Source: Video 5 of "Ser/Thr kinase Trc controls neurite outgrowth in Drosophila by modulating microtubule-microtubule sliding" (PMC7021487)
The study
The authors use Drosophila S2 cells, cultured larval neurons and living larvae to ask how microtubule sliding (the transport of microtubules along each other) and neurite outgrowth are regulated, looking at the kinase Tricornered (Trc) and the kinesin-6 Pavarotti.

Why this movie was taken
Furry (Fry) is a large protein known to promote Trc kinase activity, so the authors depleted it in neurons. The neurons were dissociated from third-instar larval brains and, for sliding assays, imaged about 1 h after plating. Left panel: control ("Ctrl"); right panel: "Fry RNAi". The D42-Gal4 motor neuron driver expresses tdMaple3-alpha-tubulin 84b, alone or with Fry RNAi. This tubulin label is photoconvertible: 405 nm light was applied to a limited region of the cell, and the converted microtubules (presumably the red signal shown) were then followed. The converted zone is not outlined in the frames shown. Spinning disk confocal, 2 frames per minute, printed clock 0 to 10 min. Scale bar 10 µm according to the video caption (the related figure legend gives 5 µm for its own images).

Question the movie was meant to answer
How does the photoconverted microtubule signal behave over time in a control neuron and in a neuron with Fry RNAi?

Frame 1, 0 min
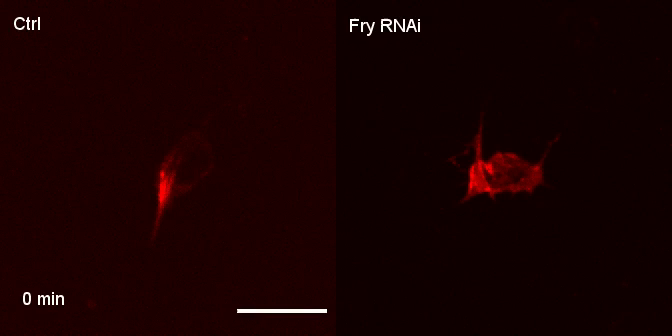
These are young motor neurons, about an hour after plating, in which microtubules are both the cell's scaffold and a movable cargo. In Drosophila neurons, kinesin-1 is known to slide microtubules along one another, and the sliding filaments push out the membrane to start neurites. The kinesin-6 Pavarotti opposes this sliding, so it must be restrained for outgrowth and engaged once growth should stop. Fry promotes the activity of Trc, and if Trc supports the Pavarotti brake, losing Fry should leave microtubules freer to slide. Photoconversion marks existing tubulin in one region, so marked filaments that later appear elsewhere report transport, though converted subunits can also diffuse and be reused in new polymer.

At the start, the control neuron holds most of its converted tubulin in a bundle running along one side of the soma into a short, tapering process, while the rest of the soma is only faintly outlined. The Fry RNAi neuron has its strongest signal at one end of the soma, but label also surrounds a darker area, probably the nucleus, and extends into several thin processes. Because the converted zone is not outlined, that wider spread cannot yet be read as sliding; this frame is the baseline for each cell.

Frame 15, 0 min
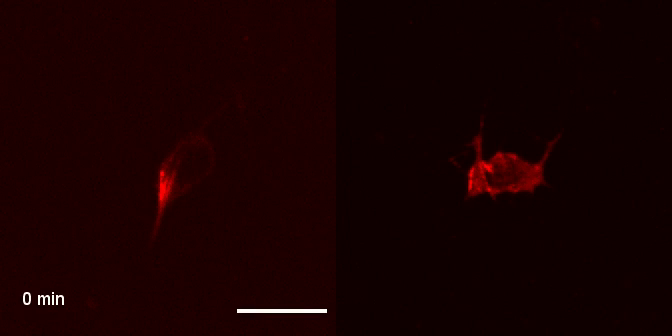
Both neurons keep their overall microtubule layout, as expected when the clock still reads 0 min and probably only one 30 s acquisition step has passed. In the control, the converted bundle stays anchored along one side of the soma and in its tapering process. The thin process at the opposite end shows slightly more clearly, but it is too faint to count as delivery of labelled microtubules.

The Fry-depleted neuron is a little more restless. Label becomes more even around the presumed nucleus as the strongly marked end dims slightly, the process on the far side of the soma carries more signal, and a short spike at the marked end pulls in. This could be the start of microtubules sliding out of the marked end, but diffusion of converted subunits or a small focus change would look similar. No individual filament can be followed from one place to another, so faster sliding without Fry remains unproven here.

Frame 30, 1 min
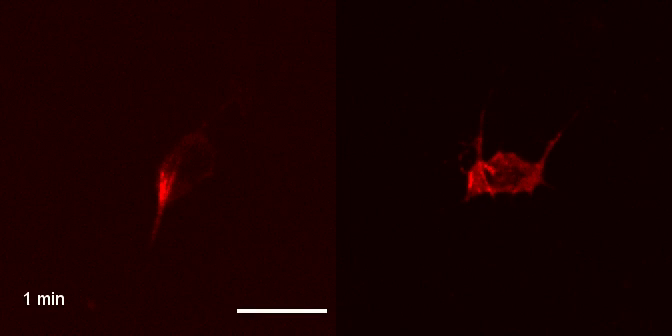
The Fry-depleted neuron now carries labelled tubulin farther out along its processes, as microtubule transport into young neurites would do. In the process on the far side of the soma, label reaches about 3 µm beyond its previous visible end. The process next to the strongly marked end also shows more of its faint tip, and fine, curved label-containing strands appear beside it. If the acquisition step is 30 s, motor-driven sliding could cover that distance. However, free converted tubulin diffuses fast enough to fill an existing process, and a thin process swinging into focus would look similar.

The marked end keeps its bright edge bundle, so the slight dimming noted earlier has not developed into a steady loss of label.

The control neuron's bundle looks a little broader at its base, but its process hardly changes in length and most label stays in place. The two cells are beginning to differ in the direction expected if Fry restrains sliding, though their different starting label patterns and this single step make that tentative.

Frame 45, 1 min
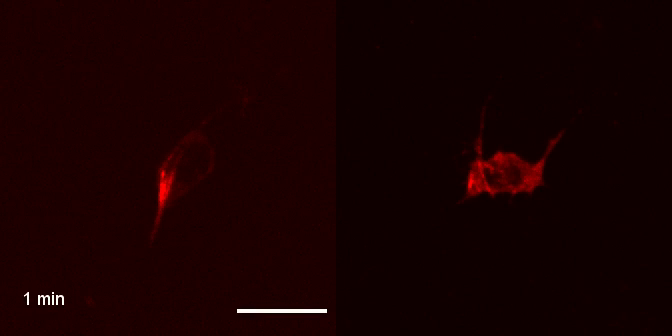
The Fry-depleted neuron is rearranging its microtubules and its edge over a single acquisition step, without sending label steadily outward. In the process on the far side of the soma, the strongly labelled stretch gains at most a few tenths of a micrometre, while the faint label beyond it becomes patchy. That process keeps the label it took up in the first minute, so its filling was not just a flicker. The fine curved strands beside the other process largely disappear, so they were probably transient membrane extensions or briefly in focus, not lasting microtubule delivery. The spike at the marked end lengthens while one on the opposite side pulls in. The marked edge bundle dims and looks less compact, perhaps through filament movement, depolymerization or a shift in focus.

The control neuron keeps its main bundle and tapering process in place. Its opposite thin process can be traced to a faint spot about 6 µm from the soma. That spot was already faintly present at the start, and the nuclear outline sharpens in this step, so a focus change is revealing existing label more clearly. This step therefore does not strengthen the earlier hint of a difference between the cells.

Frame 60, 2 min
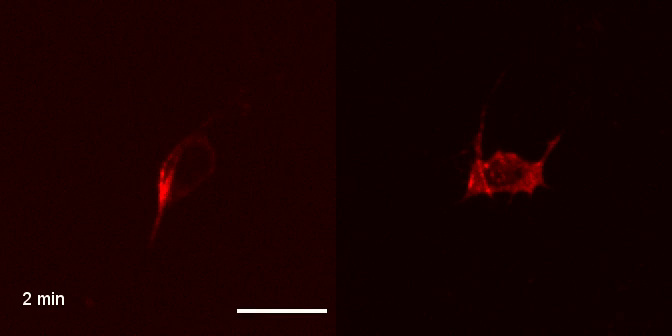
The Fry-depleted neuron has by now spread its label across the soma, away from the end that was brightest at the start. The marked end has lost about a fifth of its mean signal while the far end has gained roughly 30%, so the two are nearly equal, and the far process keeps two to three times its starting label. Microtubules moving across the soma would do this, as would diffusing converted subunits or, in part, a focus change.

Faint outer label changes in opposite directions in the two main processes. In the process next to the strongly marked end, label becomes visible about 3 µm farther out, and the strand linking its base to the opposite edge of the soma brightens. Sliding along this track could explain both, but so could the bundle settling into the focal plane. On the far side, the strongly labelled stretch shortens slightly and the faint label beyond it disappears, so that outermost advance was not lasting.

The control neuron keeps its bundle and tapering process in place, with no comparable evening-out. Its opposite thin process shows faint spots out to 10 µm or slightly more, too dim to count as delivery.

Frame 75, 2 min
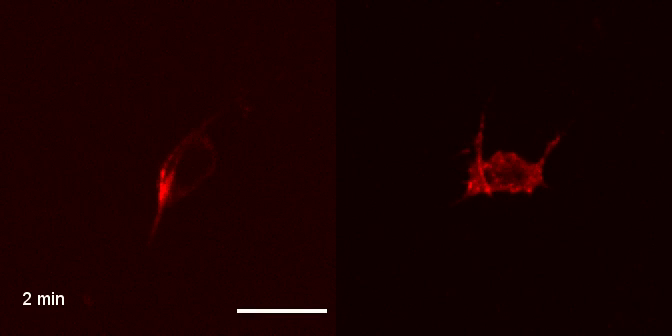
The Fry-depleted neuron reverses its latest changes in faint outer label, but the label already inside the far process stays about three times above its starting level, so the first minutes' redistribution holds. In the process next to the strongly marked end, the faint outer 2–3 µm of label fades, undoing the last advance. On the far side, faint label reappears beyond the strongly marked stretch, whose end hardly moves. The track crossing the soma into the first process persists as a smoother, curved strand, suggesting a real microtubule bundle that could support sliding, although no filament is seen travelling along it. Small protrusions along the soma's lower edge pull in, while the spike at the marked end lengthens. The dark nuclear area also becomes less distinct, so a focus shift probably contributes.

The control neuron keeps its main bundle and tapering process in place. A fine labelled strand now follows the soma edge into the opposite process, while the farthest spots fade. This may be a microtubule track coming into focus; it does not establish delivery.

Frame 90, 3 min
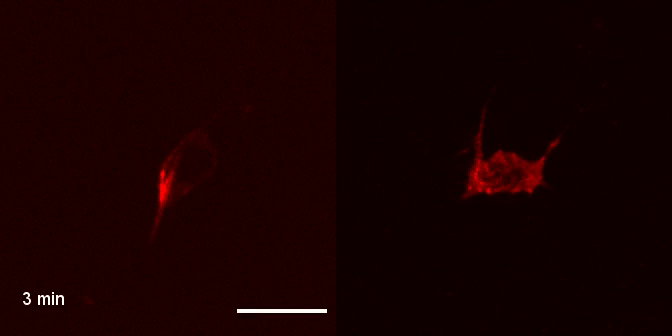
The Fry-depleted neuron reorganizes its visible microtubules within the soma while its processes stay nearly the same length. The smooth track that crossed the soma to its far edge no longer runs straight. Curved strands now wrap the presumed nucleus and converge at the base of the first process, as if the bundle had bent or slid sideways, although a shift to another focal level could reveal different microtubules. One step therefore cannot say whether the track itself has moved.

Label in the outer part of that process becomes more continuous for roughly another 1 µm, and very faint label appears slightly farther out on the far side. Similar advances have reversed before, so this is not yet sustained transport. The spike at the marked end shortens by about 1 µm, as a transient protrusion would.

The control neuron keeps its main bundle and tapering process. The strand leading into its opposite process and the nuclear outline dim together, which favours a focus change over microtubule loss and gives no evidence of delivery.

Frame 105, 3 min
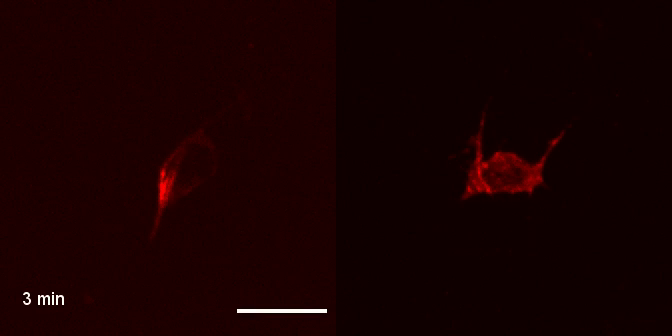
The Fry-depleted neuron again has a smooth microtubule track running from the base of its first process, alongside the presumed nucleus, to the opposite edge of the soma. Because the track returned in one step while the curved strands around the nucleus blurred, it probably persisted outside the focal plane. A bundle reaching from soma into process is a plausible sliding route, but label in that process's faint outer part recedes by about 1 µm, so no delivery is evident there.

In the process on the far side, strong label reaches almost 1 µm farther, and the small swelling behind it brightens and sits about 0.3 µm farther out. Microtubules sliding outward together would fit, as would growth past the swelling or the thin process flattening into focus.

The control neuron keeps its bundle and tapering process. The strand along its soma edge toward the opposite process brightens without a matching change in the nuclear outline. It probably lies at a slightly different height from the nuclear rim, and no label is seen arriving.

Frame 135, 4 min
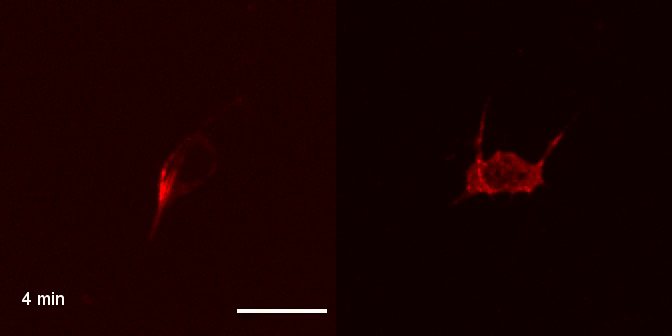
The Fry-depleted neuron keeps remodelling its edge while its labelled microtubules gain little ground. A small web beside the base of the first process broadens into a triangle and then vanishes within about a minute, and the isolated labelled specks nearby mostly fade. Such a brief life fits membrane probing or a focus change better than lasting microtubule delivery. The spike at the marked end, in contrast, lengthens by just over 1 µm, but it has reversed such gains before.

The track from soma into the first process persists, though dimmer and blending into the soma label. Label along the process becomes more continuous without its tip advancing. On the far side, the swelling stretches outward into a short streak, as a sliding or straightening bundle might, while strong label ends at nearly the same place.

The control neuron keeps its main bundle and tapering process. Its opposite process shows a clearer spot, still about 6 µm from the soma, so it looks like stationary label fading in and out, not cargo arriving.

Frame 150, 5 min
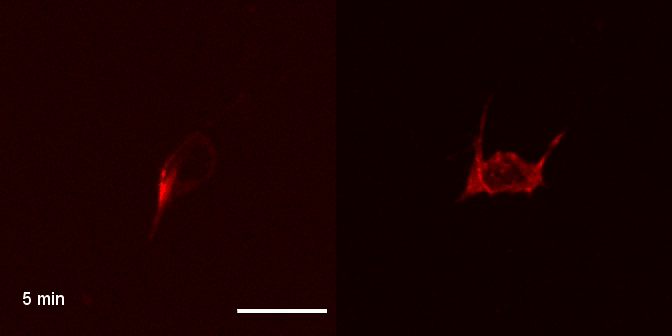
The Fry-depleted neuron reshapes the end of its soma between the first process and the spike, and labelled tubulin follows the new outline. The rounded shoulder there becomes a straight, slanted edge, the base of the first process widens into a wedge, and the spike shortens by roughly half a micrometre. This looks like cortex pulled taut between two anchored extensions, probably by actin and adhesion, with microtubules or free tubulin occupying the wedge. Sliding microtubules could also push into it, but the label reaches no farther along the process.

The curved track alongside the presumed nucleus persists through this change, supporting a real bundle. On the far side, label forms a stronger strand from soma into process, yet its bright end barely moves and the faint label beyond it fades. Some label may be entering, but the nuclear area also sharpens, so a focus shift could contribute.

The control neuron keeps its bundle and tapering process, while the distant spot in its opposite process dims without travelling.

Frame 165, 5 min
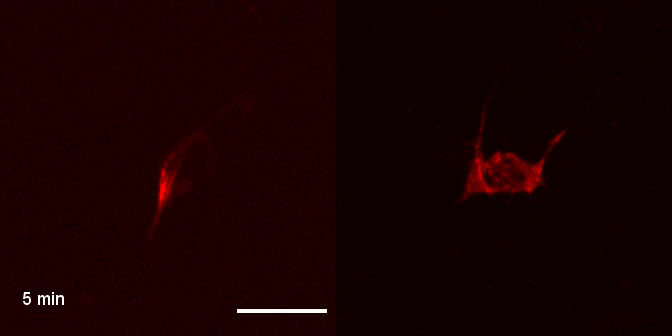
The Fry-depleted neuron shows faint label 1–2 µm farther along its first process, while the wedge formed at that process's base holds its shape. The wedge was therefore more than a momentary protrusion, and the curved track beside the presumed nucleus still joins the process. Sliding along that track could carry microtubules outward, but the new outer label is very faint and similar gains here have faded within a minute.

On the far side, small steps have added up. The swelling moves another 0.3 µm and now lies about 0.9 µm farther out than at 3 min, with the end of strong label about 1 µm farther, a drift of roughly 0.4 µm/min while the soma stays still. A short microtubule bundle sliding outward fits this slow, one-way movement better than focus flicker, though straightening of the process could contribute. The labelled strand along the lower soma edge becomes less distinct and a tiny protrusion near the far process pulls in, consistent with small edge movements.

The control neuron keeps its main bundle and tapering process. Its opposite process becomes more continuous as the nuclear outline dims, so the process probably lies at a different height from the nucleus, and this faint gain does not establish delivery.

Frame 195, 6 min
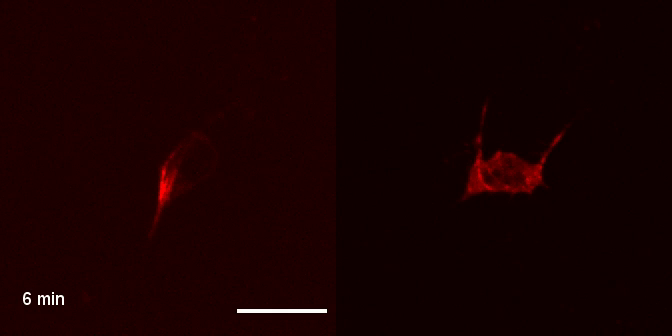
The Fry-depleted neuron moves a compact stretch of labelled microtubules outward inside its first process, the clearest transport so far. Label along the shaft gathers into a bright patch that shifts outward in both steps, by about 1.4 µm in a minute, and the sharp end of strong label advances by nearly 1 µm while label just behind the patch starts to thin. A short bundle sliding outward explains the patch, its advancing front and the thinning behind it. Diffusion would smear such a patch, and growth alone would not empty the segment behind, though focus may affect its brightness. The very faint label farther out fades, so that earlier reach was not lasting.

On the far side, a thin labelled strand appears past the former sharp end in two successive steps, reaching about 3 µm farther, while the swelling behind it stays nearly in place. Microtubules sliding or polymerizing into a thin extension would fit, as would free tubulin filling it or the tip settling into focus. The curved track and the wedge persist.

The control neuron keeps its main bundle and tapering process in place, and its opposite process becomes patchier, giving no evidence of delivery.

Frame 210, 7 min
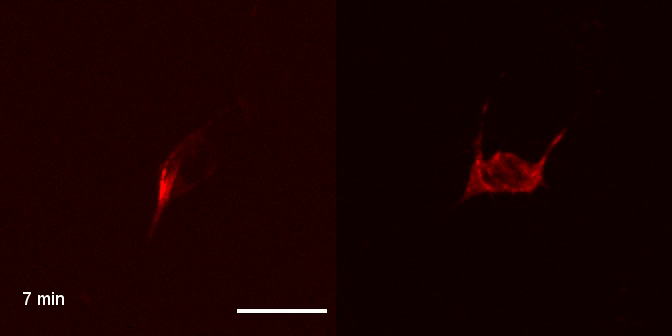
The Fry-depleted neuron's moving bundle in the first process pauses, its bright patch advancing only about 0.1 µm in this step, but the shaft behind it empties. Label there falls to about a third of its previous level, leaving a dim gap between the patch and the base. That is what a labelled bundle leaves behind when it slides outward and few labelled microtubules follow, although part of the shaft may also have tilted out of focus.

On the far side, most of the thin strand that had advanced in two steps fades, so that gain was not lasting. The stronger label behind it becomes a smoother rod joining the soma more continuously, as a straightening microtubule bundle or one settling into focus would. Both processes now show an isolated, very faint speck about 2–3 µm beyond their earlier visible tips. These could be tubulin in thin, mostly out-of-focus extensions, but with no connecting strand they do not establish delivery. The curved track and basal wedge persist, while the spike lengthens by about 1 µm.

The control neuron keeps its main bundle and tapering process. Its opposite process is faintly traceable, with its spot still about 6 µm out, again without visible transport.

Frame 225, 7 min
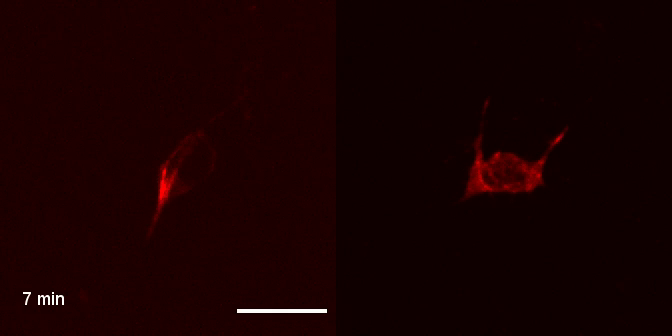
The Fry-depleted neuron's labelled bundle resumes its outward movement in the first process. The bright patch shifts about 0.6 µm and the sharp end of label advances by a similar distance, so front and patch move together. Since 5.5 min the strong end has gone about 1.5 µm outward in steps, with the dim gap behind it still open and the soma fixed. Stepwise sliding of a short microtubule bundle fits this best. On the far side, the labelled end gains about half a micrometre and the patch behind it brightens in place, as if more microtubules were joining it or it settled into focus. The isolated specks beyond both tips have gone, so they were not the leading edge of lasting delivery.

The spike at the marked end and a small protrusion at the opposite corner of the soma each pull in by up to 1 µm. The curved track and wedge persist, while the strands over the presumed nucleus give way to a rounder, speckled outline, as a different focal level would show.

The control neuron keeps its main bundle and tapering process. Its nuclear outline sharpens as its opposite process becomes a nearly continuous faint line, favouring focus over arriving microtubules.

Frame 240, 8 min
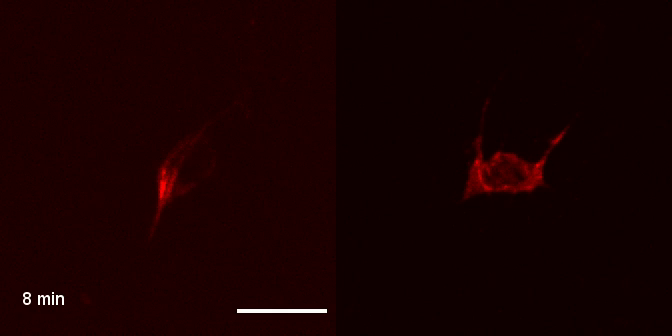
The control neuron now rearranges the visible microtubules within its soma, its clearest change so far, while its tapering process hardly lengthens. The main bundle resolves into two nearly parallel strands, a fainter side strand becomes distinct near its base, and label along the soma edge runs more smoothly into the opposite process. Filaments splaying or sliding sideways could do this, but the nuclear outline fades in the same step, so a different focal level probably exposes existing microtubules. The last note's pairing of a sharper nucleus with a clearer opposite process does not hold here, again suggesting that they lie at different heights.

The Fry-depleted neuron's moving patch in the first process pauses and dims, holding the ground it gained. Beyond it a very faint arc reappears, reaching about as far as the one at 2 min, so the process probably already extended there and the bundle is moving inside it. On the far side, faint label reaches about 1 µm or more past the former end, while the bright patch behind it stays nearly in place. The spike pulls in slightly. The wedge and curved track persist.

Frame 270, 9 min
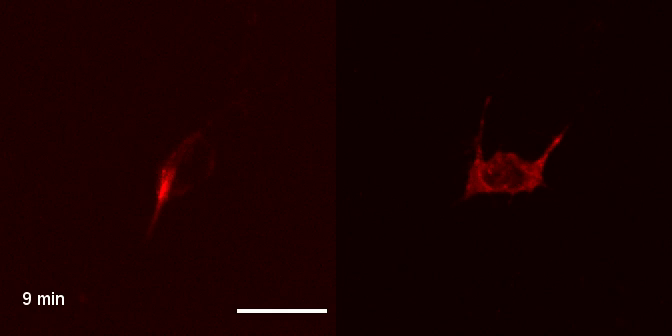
The control neuron's main microtubule bundle looks single again, so the splaying in my last note was probably a view of different filaments at another height, not lasting sideways sliding. Over two steps the paired strands merge, the side strand fades and the opposite process dims as the nuclear outline returns, which fits a focal shift, although filaments regrouping sideways remains possible. The tapering process keeps its length.

The Fry-depleted neuron again shows its labelled patch near the tip of the first process after a dim step, with its end about half a micrometre farther out. A second, weaker patch appears about 2.5 µm behind it, where the shaft had been nearly empty, so more microtubules may be following, or the shaft is back in focus. On the far side, faint label beyond the patch falls back by roughly 1–1.5 µm and the bright patch stays nearly in place, while the segment joining it to the soma brightens, so label could be entering from the soma or the process flattening into focus. The curved track and wedge persist, and a small protrusion forms on the lower soma edge. The outward shift in the first process has therefore lasted.

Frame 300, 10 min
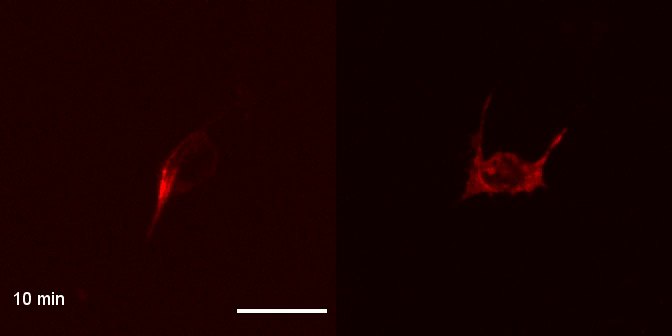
The Fry-depleted neuron ends the movie with labelled microtubules held farther out in processes it already had. In its first process, label thins in the first step, then brightens again along a more curved shaft, with the end within 0.3 µm of its last position. Bending through the focal plane could dim and restore it, or more microtubules may have moved into the stretch behind the tip. A small web, probably membrane, spreads beside its base. On the far side, the bright patch stays nearly in place as its link to the soma thins, and the small lower protrusion pulls in. The curved track persists.

The control neuron's paired strands reappear beside its main bundle, supporting separate filaments at different heights. Its opposite process becomes clearer out to roughly 7 µm, then dims, while the tapering process hardly changes.

Across 10 min, strong label in the Fry-depleted cell advances about 3 µm in the first process and 1.5 µm or more on the far side, and the initially brightest end loses about 40% of its mean signal, about twice the cell's overall fading. The control shows no such advance. The direction fits freer sliding without Fry, but different starting patterns and one cell each leave the cause open.

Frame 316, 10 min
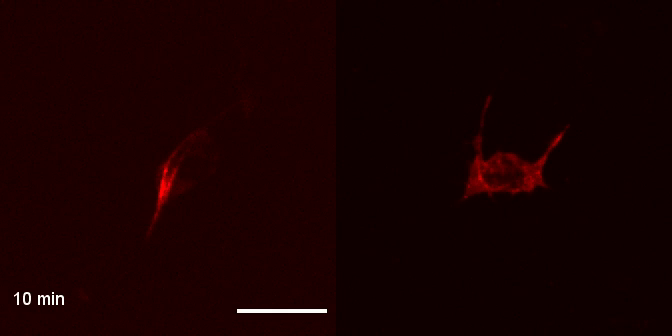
The Fry-depleted neuron draws in the small web beside the base of its first process, leaving a compact labelled knob on the shaft, so the web was probably a brief membrane extension and not a new branch. Label in this process gains no ground at its tip but stays concentrated there, about 3 µm beyond its strong end at the start. On the far side, the bright patch elongates into a smoother rod joined more continuously to the soma, and its end reaches only about half a micrometre farther. Microtubules sliding past one another could lengthen the bundle this way, but straightening into focus would look similar, and a bright spot near the presumed nucleus disappears in the same step. The curved track persists.

The control neuron's paired strands and side strand sharpen as its nuclear outline fades, repeating the view at 8 min, which favours a returning focal level over new splaying. Its opposite process is traceable again to the familiar spot about 6 µm out, without visible delivery. The movie therefore closes with outward displacement held in the Fry-depleted cell and none detectable in the control.

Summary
Young motor neurons use microtubules as both scaffold and movable cargo. In other work, kinesin-1 slides microtubules to drive neurite outgrowth (PMC4739764), while Pavarotti brakes sliding and Fry promotes Trc activity. Over 10 min the control neuron keeps most converted tubulin in one bundle entering a tapering process that does not lengthen. Strands near the bundle and label in the opposite process come and go (2, 7 and 10 min), probably at different heights.

The Fry-depleted neuron moves its label. By 2 min the brightest soma end loses about a fifth of its signal while the far end gains, and the far process fills. From 3 to 5.5 min a patch there creeps about 0.9 µm outward, then stalls and brightens. From 5.5 to 7.5 min a bright patch travels about 2 µm along the first process in steps, leaving a dim gap behind, and it stays out. By the end, strong label reaches about 3 µm farther in the first process and 1.5–2 µm farther on the far side, while the soma stays put.

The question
Largely answered for this pair of cells. The control's converted signal stays in its original bundle and process (0, 5 and 10 min). In the Fry RNAi neuron, signal evens out across the soma, about five times more accumulates in the far process (about 2.6 times if counted from 0.5 min), and label shifts toward the tip of the first process, although the total there hardly changes. A compact patch moving with a gap behind it is best explained by a sliding microtubule bundle. The early spread could include diffusing subunits. Faint outer label comes and goes with focus, and the arcs at 2 and 8 min suggest that the first process already extended beyond the visible label. The direction fits freer sliding without Fry and resembles the study's Trc-depletion movie, where label ran about 7 µm into a process within a minute. One cell per condition, unmarked conversion zones and different starting patterns leave the effect's size and cause open.

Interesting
1. The first-process patch moves in steps, 0.6–0.8 µm in some half-minutes and about 0.1 µm in others (5.5 to 8 min). Sliding motors may engage and stall against crosslinkers. Fairly sure of the movement, unsure of the pauses. Test: image every few seconds in 3D, with and without kinesin-1.

2. A curved microtubule track links the far soma edge, the presumed nucleus's border and the first process (clear at 5 min). It could be a preferred route for sliding or a cage positioning the nucleus. Moderately sure it is a real bundle, unsure of its role. Test: convert a small spot on it and follow the label in 3D.

3. The soma edge between the first process and the spike straightens into a labelled wedge by 5 min and persists at 7 min. Cortex may be tensed between adhesions, with microtubules following. Moderately sure of the shape change, unsure of its cause. Test: image actin and adhesion markers, then cut or inhibit actomyosin.

